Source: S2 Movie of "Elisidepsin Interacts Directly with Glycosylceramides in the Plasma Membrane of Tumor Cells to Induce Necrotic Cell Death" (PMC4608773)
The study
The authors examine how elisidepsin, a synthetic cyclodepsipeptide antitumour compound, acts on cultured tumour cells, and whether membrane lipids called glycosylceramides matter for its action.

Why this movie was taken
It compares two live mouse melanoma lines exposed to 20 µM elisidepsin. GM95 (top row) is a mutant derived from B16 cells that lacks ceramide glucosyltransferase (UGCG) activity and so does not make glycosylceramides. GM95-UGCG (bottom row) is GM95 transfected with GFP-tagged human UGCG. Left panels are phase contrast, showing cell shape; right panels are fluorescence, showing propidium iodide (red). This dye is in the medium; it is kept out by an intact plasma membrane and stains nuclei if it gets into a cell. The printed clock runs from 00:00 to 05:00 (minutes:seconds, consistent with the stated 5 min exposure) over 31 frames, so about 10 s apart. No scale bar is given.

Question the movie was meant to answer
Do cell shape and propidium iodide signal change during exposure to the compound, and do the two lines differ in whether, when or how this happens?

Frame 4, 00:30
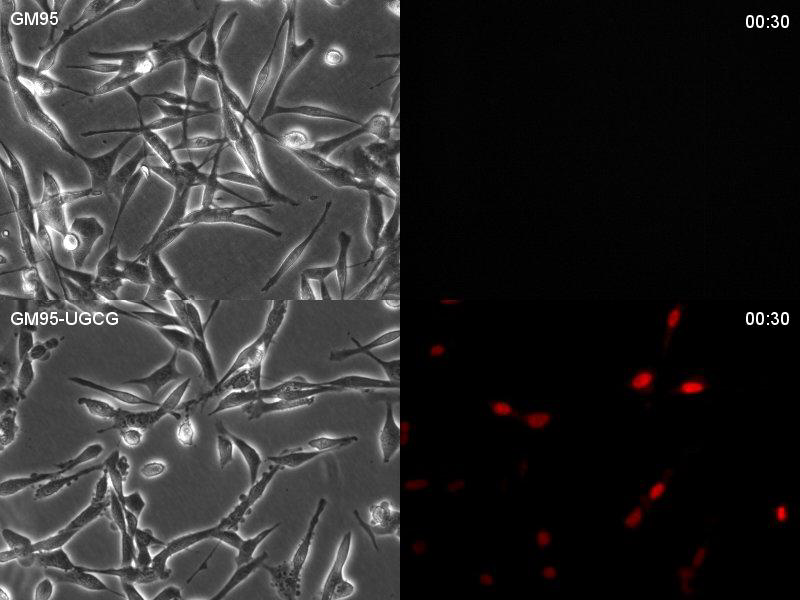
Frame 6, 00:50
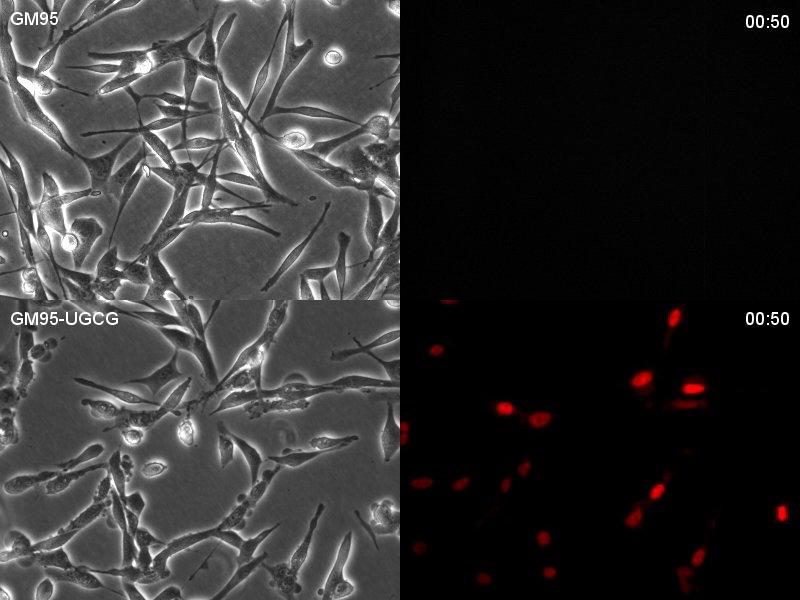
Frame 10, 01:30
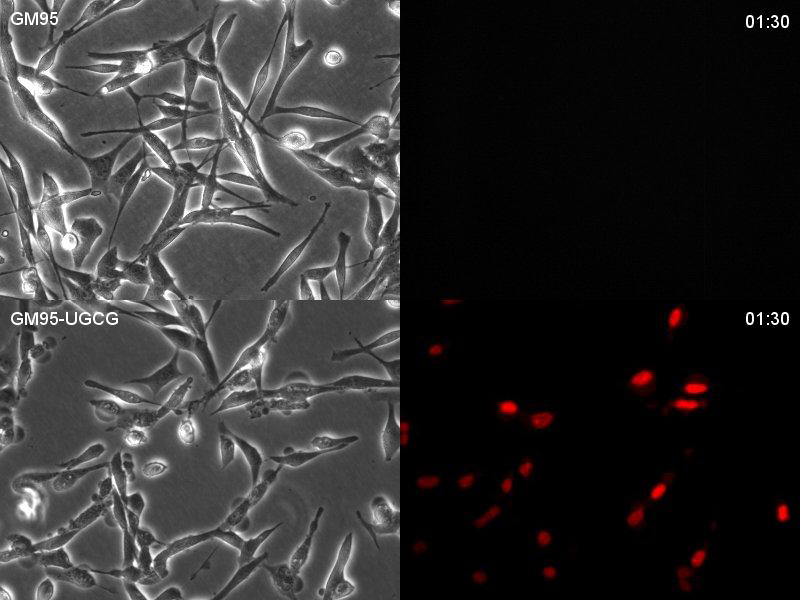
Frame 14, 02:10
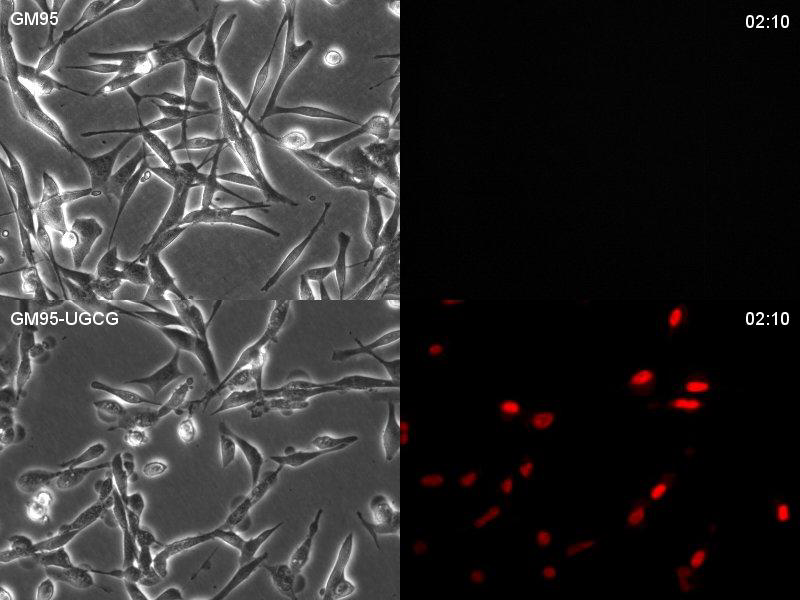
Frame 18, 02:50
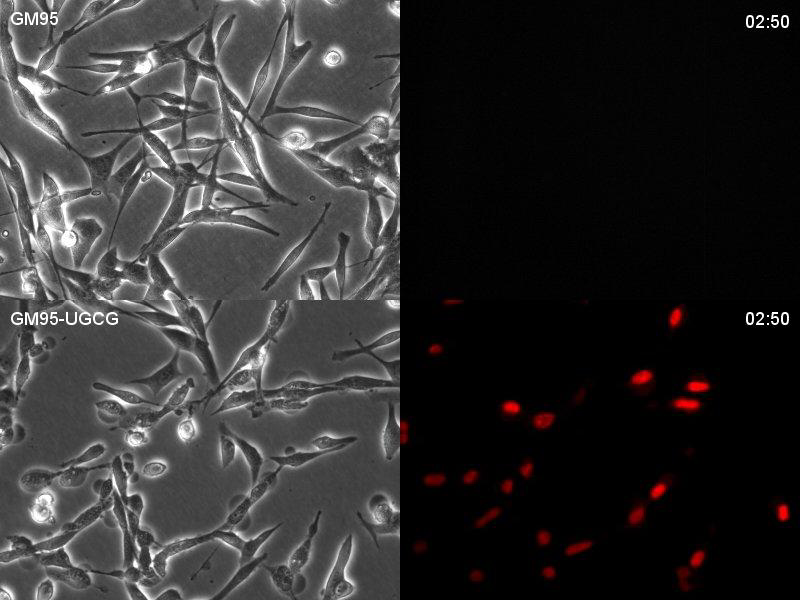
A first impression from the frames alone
Dye-filled nuclei keep travelling toward the cells' anchored ends for minutes after the membrane has failed. Seen: the stained nucleus nearest the field edge moves steadily inward from 00:30 to about 04:40. Its neighbour moves less, and nuclei nearer the junction hardly move. The end-to-end pair also shifts slightly toward the process cluster, while other stained nuclei stay put, so stage drift does not explain it. By eye the shift of the outermost nucleus exceeds one nuclear length. The earlier notes describe one free end drawing in, but not this graded movement of nuclei along a chain. Established: actomyosin can contract in permeabilized cells if ATP and calcium remain, and stretched cells recoil when adhesions release. Inference: leaky cells may still be contracting, or the chain may be relaxing elastically toward its firmest anchor, so mechanical failure could be a slow phase separate from barrier failure.

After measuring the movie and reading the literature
Few leaky cells keep shortening, carrying their nuclei
After the drug makes tumour cells leaky, 4 of 22 tracked dye-filled nuclei travel far over the next minutes because their cells shorten towards an attached end, while most stained nuclei hardly move.

What cannot be tested comes first: no movie here separates active contraction from passive recoil, and the result comes from one field.

Elisidepsin makes many GM95-UGCG cells leaky within tens of seconds. The first reader saw some stained nuclei travelling afterwards. That is correct for a minority. Of 22 tracked stained nuclei, 4 move more than 10 px, 4 move 5-6 px and 14 move less than 5 px. The outermost nucleus of the chain moves 23.7 px, about 1.1 of its own length, its neighbour 18.9 px and the junction nuclei under 4 px. About half of the tracked travel remains at 01:30, a minute or more after dye is first seen. In the resistant GM95 row, 0 of 12 points exceed 1 px, while the same tracker follows a 21 px movement in the sensitive row. Image drift is up to 2.6 px and uneven, so shifts below about 3 px mean nothing.

The cell moves, carrying the nucleus: tip and nucleus travel together in both large movers whose tips were tracked. In the outermost cell the outer end rounds while a strand still joins the junction. Movement starts with dye entry, within one or two frames, and slows smoothly. A floating clump lands later and changes nothing, and one nucleus travels 20.4 px the opposite way, so neither a push nor a flow explains it.

The reader inferred a mechanical failure separate from barrier failure. This is only partly supported. Movement does outlast dye entry. One spindle draws in its tip by 20 px before visible dye, which comes faintly after about 04:20. But 10 of 11 points on dye-negative or late-staining cells move less than 3 px, so large shortening is mostly a feature of leaky cells, and the clipped red background could hide slight leakage in the exception. The reverse case, cell H leaking without shortening, failed on re-measurement and is withdrawn. Calcium influx is known for this drug and could drive contraction; that is inference.

The source passages and Figs 1D and 4D report vesicles and dye at end points, not movement. HCT-116 showed no clear repeat. Actin-dependent retraction and clustered displacement after pneumolysin in dye-excluding astrocytes is the nearest known result; contraction after perfringolysin O and retraction after beta-toxin are also reported. What remains is the minutes-long shortening of already stained cells with this drug: real, modest, and a new case of a known kind.

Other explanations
- Stage or image drift: rejected for the 4 large movers (10.6-23.7 px against at most 2.6 px, in differing directions), not for shifts below about 3 px.
- Flow: unlikely (about 3%). M moves opposite to A, and most neighbours stay.
- Push by the bright clump landing at 01:20-01:50: rejected. A and B move before it and show no speed step.
- Nucleus sliding inside a still cell: rejected for B and F only.
- Centroid bias from growing dye: minor; phase kymographs show the same curves.
- Ordinary motility: unlikely. 0 of 12 GM95 points exceed 1 px. An automatic corner tracker separated the lines only weakly, 3/57 against 7/55 points above 5 px.
- Passive recoil or rounding by swelling (about 45%), persistent contraction in leaky cells (about 35%), mixture (rest): untested.

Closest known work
Nearest: PMC3210454 (opened, passages). Pneumolysin on astrocytes: retraction of cells and processes and directional displacement in clusters, blocked by cytochalasin D, in cells excluding propidium iodide. Same: toxin-induced retraction, clustered displacement, retraction without dye entry. Differs: about 30 min, permeabilized cells excluded from analysis, other toxin and cells. Left as new: minutes-long shortening followed in cells already dye-positive, with this drug (4 of 22 nuclei, one field).
- PMC6669444 (opened, passages): perfringolysin O on HeLa; cells contract shortly after toxin. Sublytic and recoverable; no nuclear tracking.
- PMC3667183 (opened, passages): beta-toxin on endothelial cells; cell borders retract and cells round up with intact nuclei, but from about 1 h.
- PMC3083409 (opened, passages): same drug on A549 and HeLa; swelling, blebs, vesicles, calcium influx and dye entry; retraction not mentioned in passages read.

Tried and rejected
- Corrected from my first draft: cell H was said to leak without moving more than 1 px. More points show its tip at 0.7 px but its lower body and base at 2.1-2.5 px, mostly before or as dye arrives, its dye-nucleus centroid at 2.3 px, and phase frames show it rounding with a bleb at the tip. The tip tracker may be locked to the bleb. H is dropped as evidence that leakage occurs without shortening.
- H moving before dye and stopping after: only 2 px, within drift uncertainty.
- Drift, clump collision and flow as explanations of the large movers.
- Corner tracker and whole-frame difference, 13.9 GM95 against 13.0 GM95-UGCG: weak or uninformative.
- HCT-116 repeat: not seen.
- Literature searches without a closer match: checks.

